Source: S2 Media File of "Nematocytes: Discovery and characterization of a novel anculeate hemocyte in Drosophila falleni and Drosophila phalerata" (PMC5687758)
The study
The authors survey the blood cells (hemocytes) in the hemolymph of less-studied Drosophila species, mainly the mushroom specialists Drosophila falleni and Drosophila phalerata, using stains, electron microscopy and live imaging. Hemocytes of these larvae include plasmatocytes (small, round cells) and nematocytes (cells with long, narrow spindle-like projections).

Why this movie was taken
It is part of the live-cell description of nematocytes. Hemolymph cells from late-stage larvae are kept in PBS on a poly-L-lysine-coated coverslip and filmed by DIC with a 60x objective. It is a single grey panel with no fluorescent marker, so nuclei are not labelled. The species in this film is not stated and no drug treatment is mentioned. Images are 2 min apart, played at one per second; there are about 17 distinct images. No clock or scale bar is visible in the frames checked. The caption mentions a white caret marking a region of interest, but none is visible in the first or last frame.

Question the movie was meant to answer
How do the shape and position of these cells, and their relation to neighbouring cells, behave over time?

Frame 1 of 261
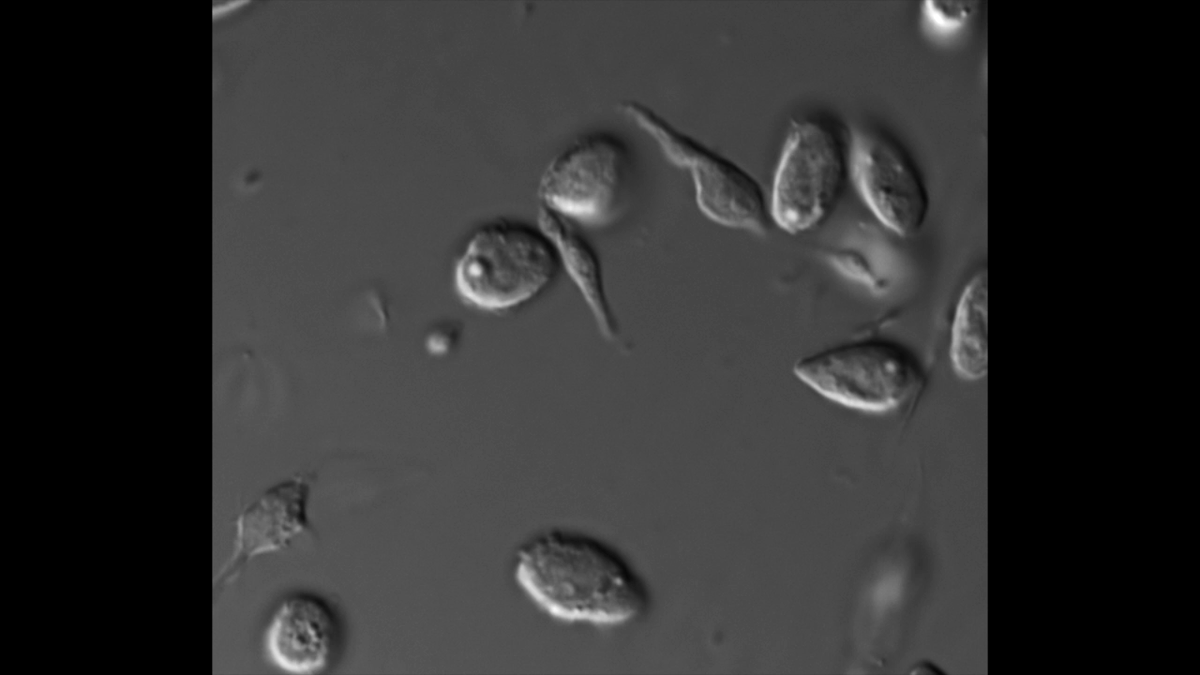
These are larval blood cells taken out of circulation. In the animal they drift in hemolymph or rest on tissue; in Drosophila generally, plasmatocytes engulf microbes and debris and help wall off parasitoid eggs. The role of nematocytes is less settled, although in Zaprionus indianus they have been linked to encapsulation of wasp eggs [PMC4479215]. Here poly-L-lysine gives the cells a charged surface to stick to, and PBS lacks hemolymph proteins and nutrients, so the film probes what their cytoskeleton and adhesion do outside the body.

The population already spans several shapes. Rounded or oval granular cells, probably plasmatocytes, stand thick enough to cast strong DIC relief, which suggests limited spreading, and some contain a refractile inclusion, perhaps a vacuole or droplet. Two clear spindle cells, probably nematocytes, have a swollen body drawn out into narrow processes. The swelling need not mark a nucleus: related spindle-shaped hemocytes of Z. indianus include both single-nucleated cells and anucleate filamentous fragments [PMC10768004]. One spindle tapers at both ends and touches the two rounded cells beside it; the other ends close to an oval neighbour. A teardrop-shaped cell and an angular cell with a trailing process look intermediate, but one image cannot show whether they are extending, retracting or stably shaped, nor whether the contacts are adhesions or chance settling.

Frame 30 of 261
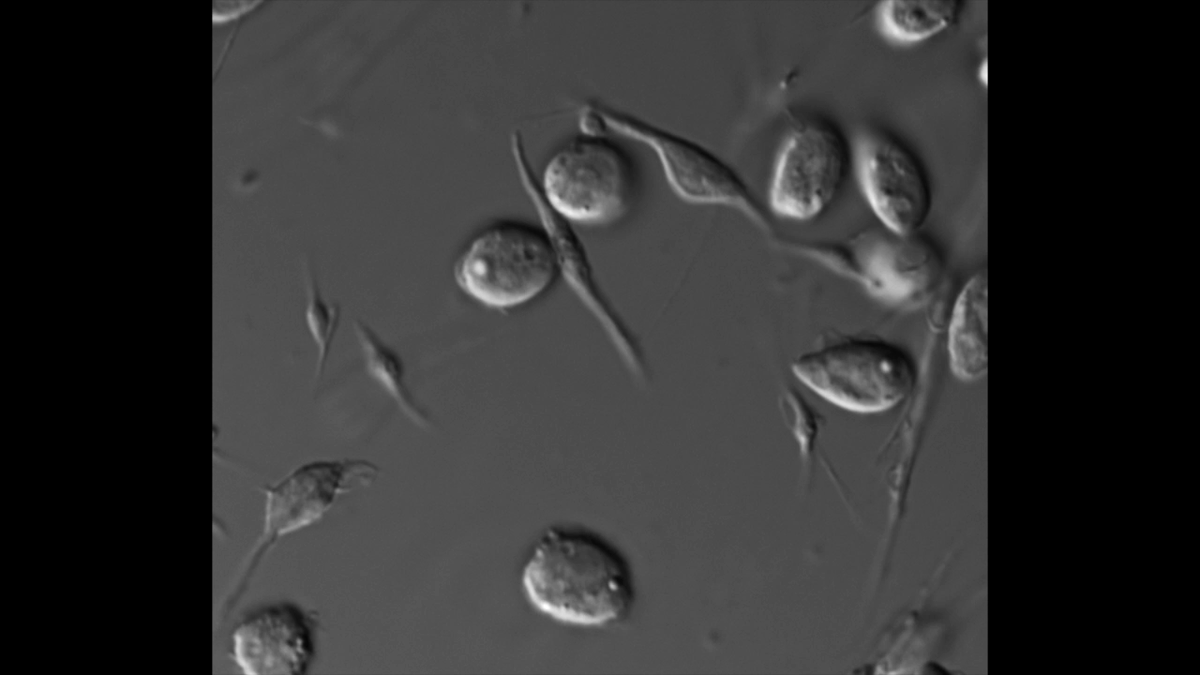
The nematocytes are actively reshaping, and fast: these changes come within one recorded interval, nominally two minutes. The spindle wedged between the two rounded cells has nearly doubled in length, thinning its body and pushing straight processes out at both ends, one now passing well beyond the upper rounded cell. Cytoplasm appears to move from the body into the processes, probably driven by the cytoskeleton; nematocytes of Zaprionus indianus carry dense actin along the full length of their projections [PMC4479215]. The other large spindle has lengthened too: one tip, with a small bulb, has reached the upper rounded cell, and the other appears continuous with a slender element beside an out-of-focus cell, though overlap cannot be excluded.

The angular cell has advanced and extended a curled, ruffle-like leading edge while its tail trails, which suggests crawling. The large oval cell lying apart from the others has rounded up, from about 1.5 times as long as wide to about 1.1, so plasmatocyte-like cells also change shape, but without forming spindles.

Several small spindles now lie in focus. They may have settled, crawled in or be cell fragments; without a nuclear label these cannot be separated.

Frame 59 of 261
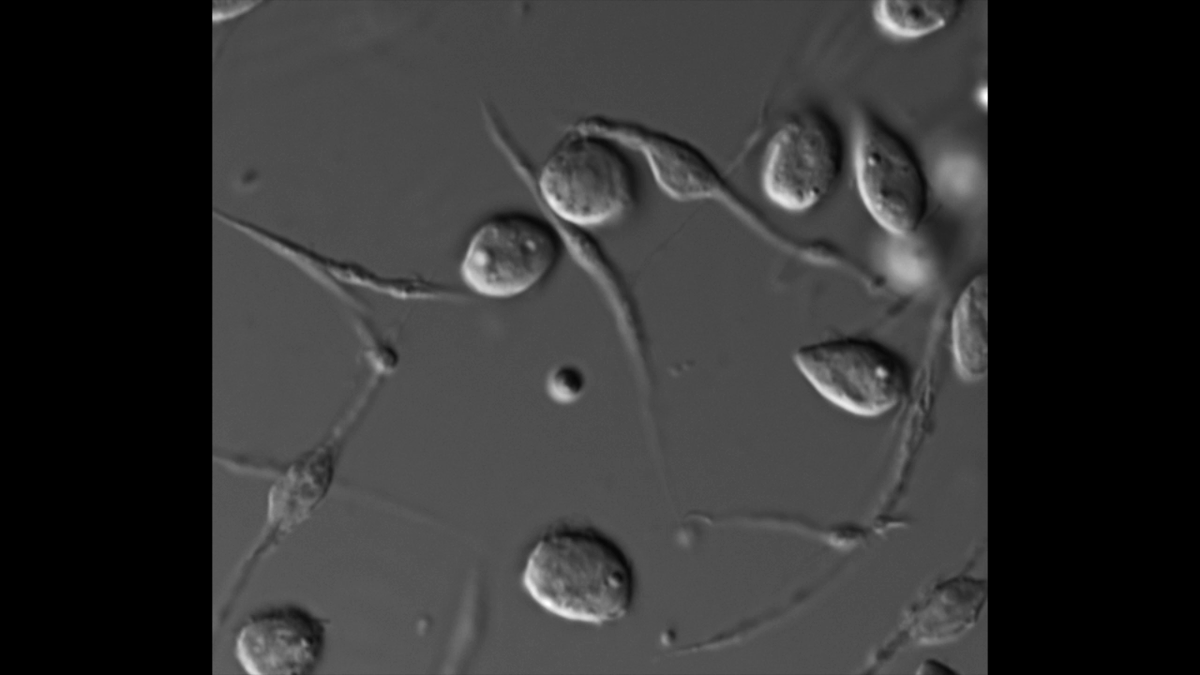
The nematocytes keep elongating over the next two minutes or so, and their processes now meet one another. The wedged nematocyte has pushed both tips outward; its lower process is much longer and curved, thinning until it nearly touches the tip of a slender beaded element. Its body has become a slight swelling, so cytoplasm is probably being redistributed into the arms, with cytoskeletal growth extending the tips. The other large spindle now drapes over the upper rounded cell, and its opposite process carries a distinct bead. Such swellings form well away from the main body, so a swelling cannot by itself be read as a cell body with a nucleus.

The angular cell has lost its ruffle and extended a process to a small knob-like body, showing that a crawling form can become spindle-like. The two small spindles near it are no longer recognizable; longer elements lie there, but growth, arrival and fusion cannot be separated. Plasmatocyte-like cells stay anchored and mostly rounded or oval, though a tapered one near the draped nematocyte's far arm has begun to draw out one end. None of them sends out long arms, so the differences in motility probably reflect cell type rather than the shared PBS conditions.

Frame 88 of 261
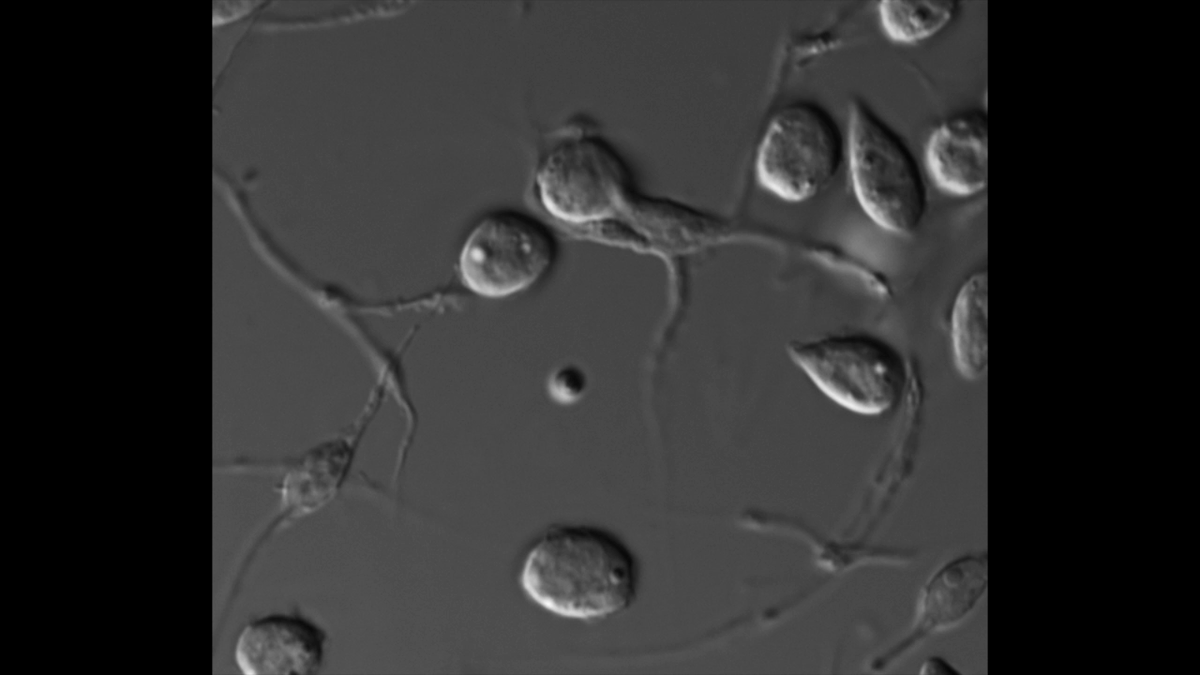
The nematocytes now retract and regroup as well as extend, so elongation is only one phase of their motility. The two central nematocytes have drawn together beneath the upper plasmatocyte-like cell: the wedged cell's upper arm is mostly gone, the draped arm is reduced to a small cap, and their bodies form one branched mass, with one arm running down and another toward the oval cells. Adhesion followed by arm contraction, possibly actomyosin-driven, could do this; DIC cannot tell close overlap from membrane fusion.

The near-meeting with the beaded element did not last: the element's facing arm is about 40% shorter, and its bead has become a branched, star-like node that still joins several strands. The spindle at the lower edge has retracted into a smooth oval with one blunt process and a round internal outline, possibly its nucleus. Near the angular cell, a long process now crosses its arm and ends in a fine curved tail.

The rounded cells hold their places and the teardrop keeps its point, but the tapered cell has drawn its outer end into a sharp tip. Plasmatocyte-like cells can therefore lengthen too, though on a far smaller scale than the nematocytes.

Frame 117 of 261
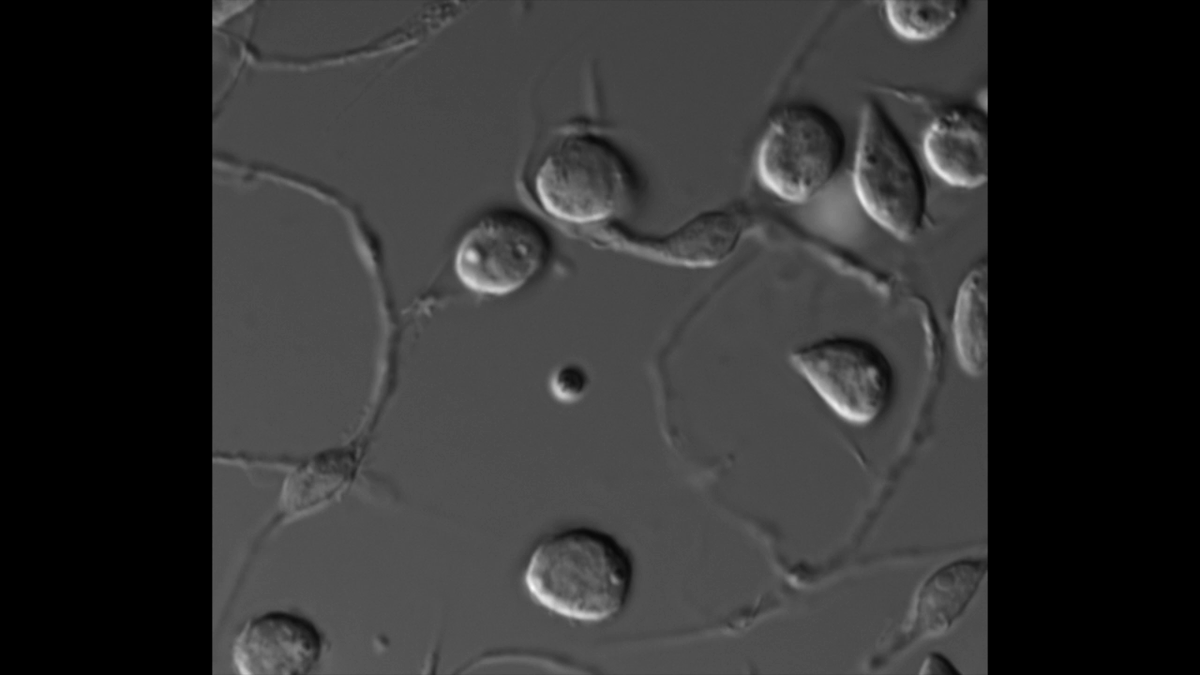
The nematocytes now link end to end into a web. The central branched mass has resolved into a slimmer body with a strand curving around the upper plasmatocyte-like cell. Only one body is now distinct, so the two central nematocytes may have merged, or one may have thinned into a strand. The arm that ran down from the mass now starts near the body's far end, and its thin, bent strand reaches the star-like node, while the opposite arm nearly meets the slender element beside the teardrop cell. Together they almost ring the teardrop cell. The node has kept several long arms, so it behaves as a persistent junction.

The angular cell's arm and the process that crossed it now form one smooth arc, and the side branch toward a plasmatocyte-like cell has shrunk to a small spiky tuft. Adhesion at the tips followed by contraction could shift strands this way, but the curved and kinked strands do not look taut, and membrane fusion remains unproven.

Plasmatocyte-like cells stay put, although the teardrop cell has shortened and turned. The two tapered cells have acquired fine spikes nearby, possibly filopodia or passing processes, so encirclement could be chance rather than capture.

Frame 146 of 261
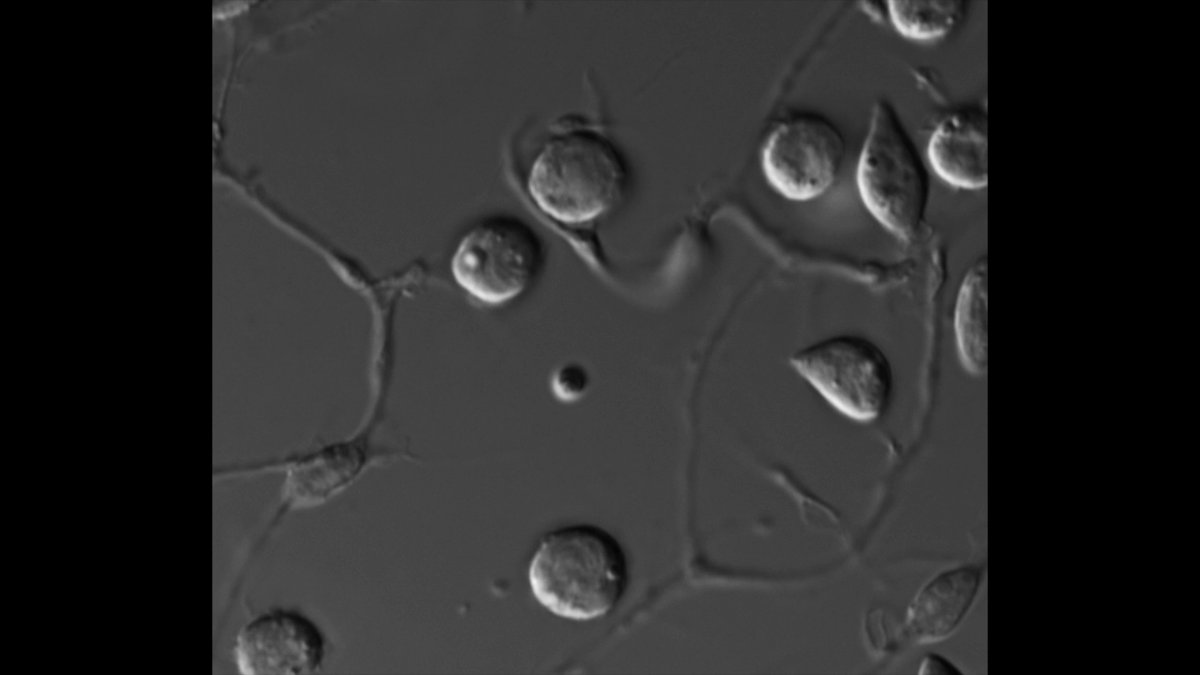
The nematocyte web changes its geometry within one recorded interval, nominally two minutes, and several strands now run straight between junctions, as cables under tension would. The angular cell's smooth arc has become two nearly straight segments meeting in a Y, held by a thickened side branch that reaches toward a plasmatocyte-like cell. Below the central nematocyte, the bent strand has straightened too, and a three-way junction now lies about a cell diameter farther from the teardrop cell than the star-like node did. If it is the same junction, it slides rather than marking a fixed anchor. Actomyosin contraction between adhesive ends could do this, although nothing here reports force.

The tightening is not general: the central nematocyte bows into a deep hook. Its body has blurred while its ends and the plasmatocyte-like cells beside it stay sharp, so it has probably lifted off the glass between two footholds. The slender element's tip now meets the tapered cell, and a forked process has appeared inside the ring, so extension continues alongside any contraction. The plasmatocyte-like cells barely move, but the large lower one is now nearly circular.

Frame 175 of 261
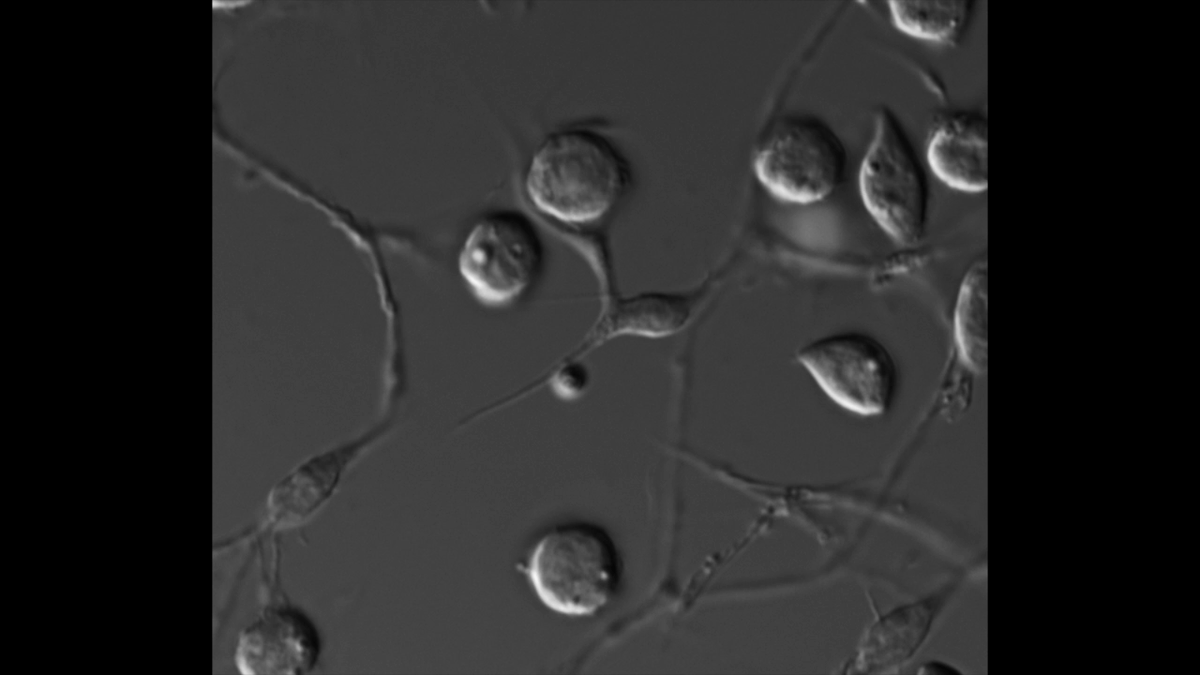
The central nematocyte has come back down and is probing new ground. Its body, blurred in the previous recorded image, is now a sharp, compact swelling, while the neighbouring plasmatocyte-like cells stayed in similar focus. This supports a temporary lift off the glass. From the body's forked end, one arm still holds the upper plasmatocyte-like cell and a new, straight, tapering process passes the small round body into open space. Fast actin- or microtubule-based extension could produce it, although an existing arm may have swung round.

Elsewhere contacts are being exchanged. The angular cell has slimmed into a spindle, and its Y has softened into an arc as the side branch fades, so any tension that held those segments straight has probably eased. The strand by the tapered cell now reaches a ruffled pad beside the oval cell beyond the teardrop. The forked process has given way to a larger branched array, one beaded arm nearing the lower junction. Plasmatocyte-like cells stay put, the lower one bearing a tiny protrusion.

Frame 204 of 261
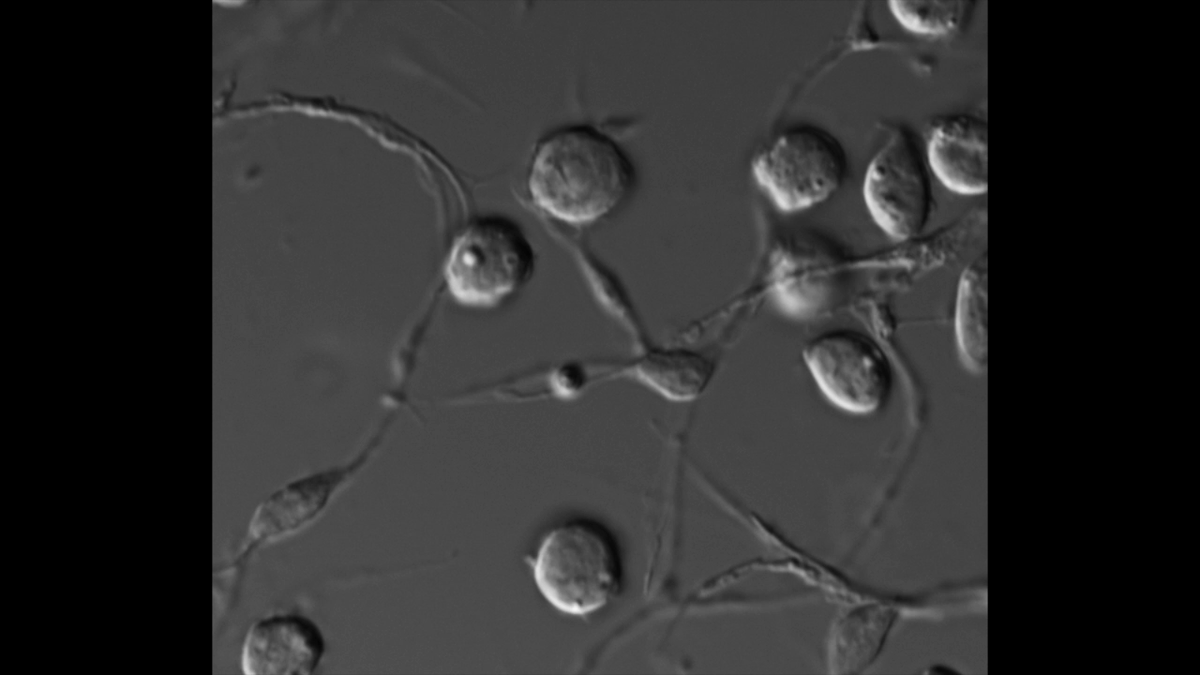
The nematocytes now shift whole strands sideways and bring separate parts of the web together, within one recorded interval. The former angular cell's long process has swung across onto the inclusion-bearing plasmatocyte-like cell, where it looks split into two strands. The central nematocyte's body has moved about its own length, and its probing arm now flanks the small round body as paired strands that nearly meet a knob on that process. Shortening between adhesive contacts would explain this, though strands already off the glass could also be swept over.

Beside the teardrop cell, the ruffled pad appears to have pulled away from the oval cell while a thin, straight thread still joins them, which resembles a retraction fibre and suggests that adhesion outlasts withdrawal. The lower branched array has drawn into two arms converging beside the smooth oval nematocyte.

Plasmatocyte-like cells are reshaping in place. The teardrop cell has lost most of its point, and the rounded cell next to the tapered one has gained a lobed edge, which could be blebbing or ruffling. The blurred cell between them and the teardrop shows sharper edges but is still out of focus, so it sits above the glass behind a crossing strand.

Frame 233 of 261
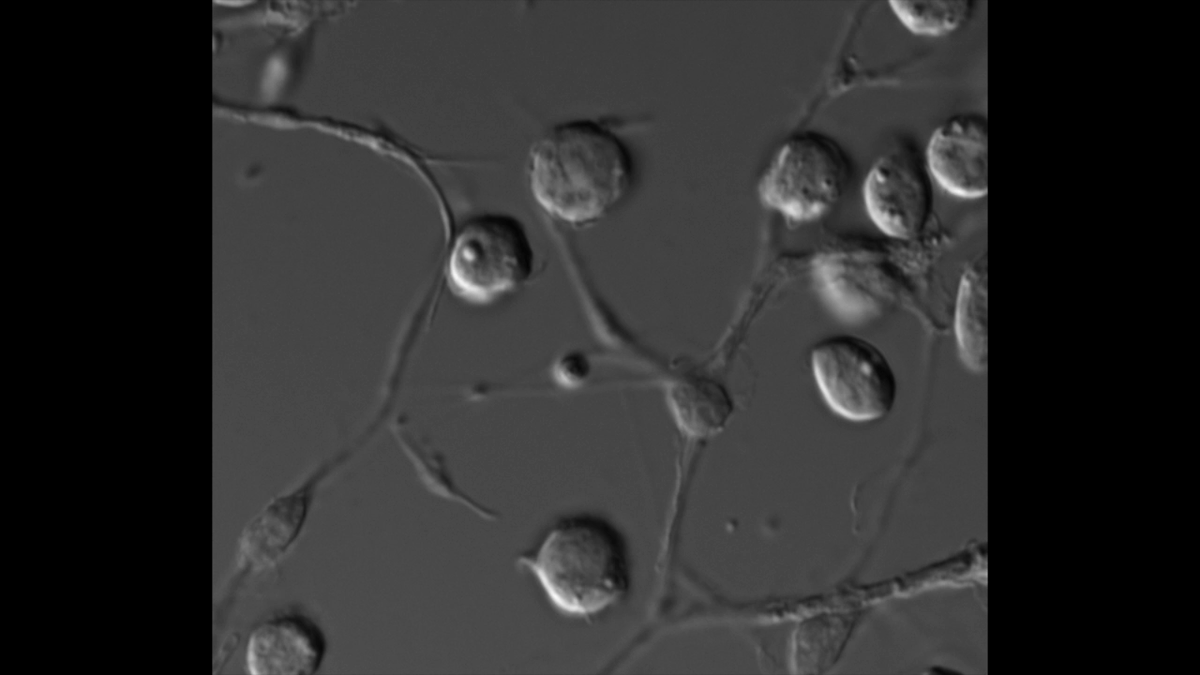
The nematocytes are gathering loose arms into fewer, thicker strands, while the central cell sits as a hub. Its body has rounded and shifted toward the lower junction, where a sharper, straight arm now connects it; other arms run to the upper plasmatocyte-like cell, the small round body and the ruffled cluster. Unequal pull from adherent arms could reposition it. A faint, thin-edged veil beside the body may be a lamella or bleb.

Near the smooth oval nematocyte, the two converging arms have given way to one thick, rough cable, and the split strand by the inclusion-bearing cell is now nearly single. Adhesive zippering could do this, although DIC cannot exclude fusion or one strand replacing another. A small spindle lies beside the former knob junction; it may be a new arrival or a detached arm.

The blurred cell has shifted sideways and is still out of focus, so it has not settled on the glass. Other plasmatocyte-like cells hold position, but the tapered one has lost its sharp outer tip and become a short oval, one neighbour keeps its lobed edge, and the lower one's protrusion has grown into a short spike.

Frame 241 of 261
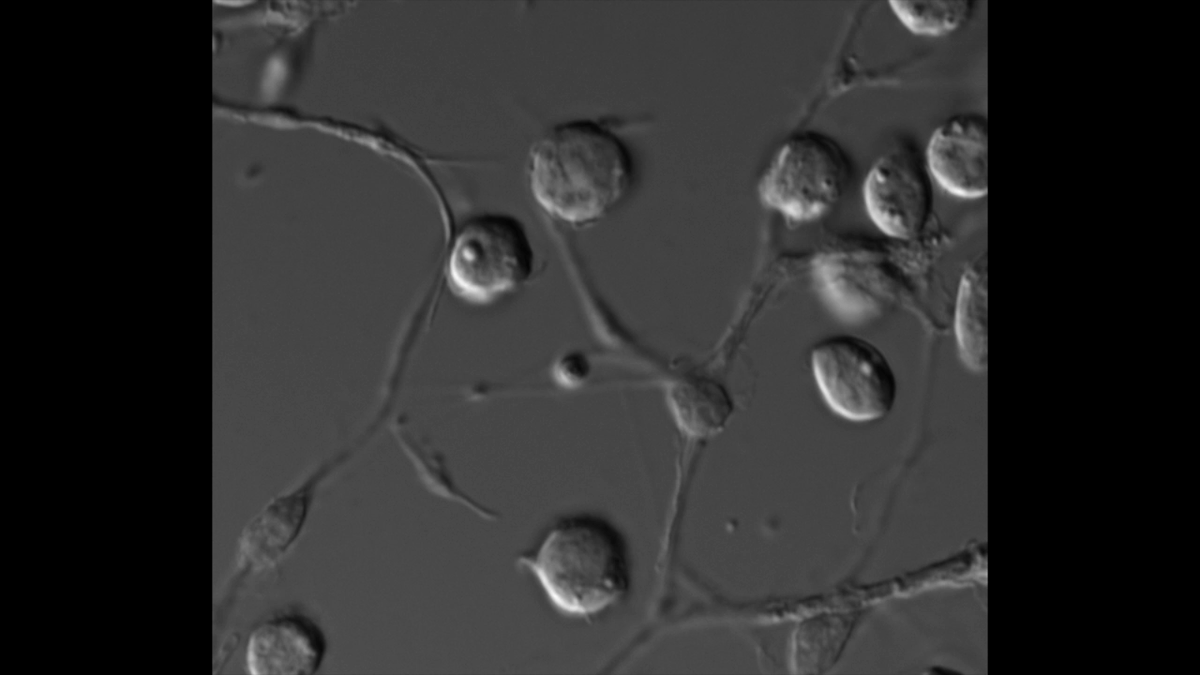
The hemocytes show no change over this interval, and that is not evidence that the nematocytes have paused. Each recorded image is held for many movie frames, and this is the same exposure as in the last note, so no biological time has been sampled. The central nematocyte keeps the same rounded body, arms and faint veil, and the thick cable beside the smooth oval nematocyte is equally unaltered.

The hold therefore cannot show whether the web has reached a balance of tension or is still contracting, nor whether the cable's strands are zippered together or fused. Nor can it tell whether the small spindle by the former knob junction is a motile cell or a detached arm. These questions stay open here; only further exposures, preferably closer together than two minutes, could test them.

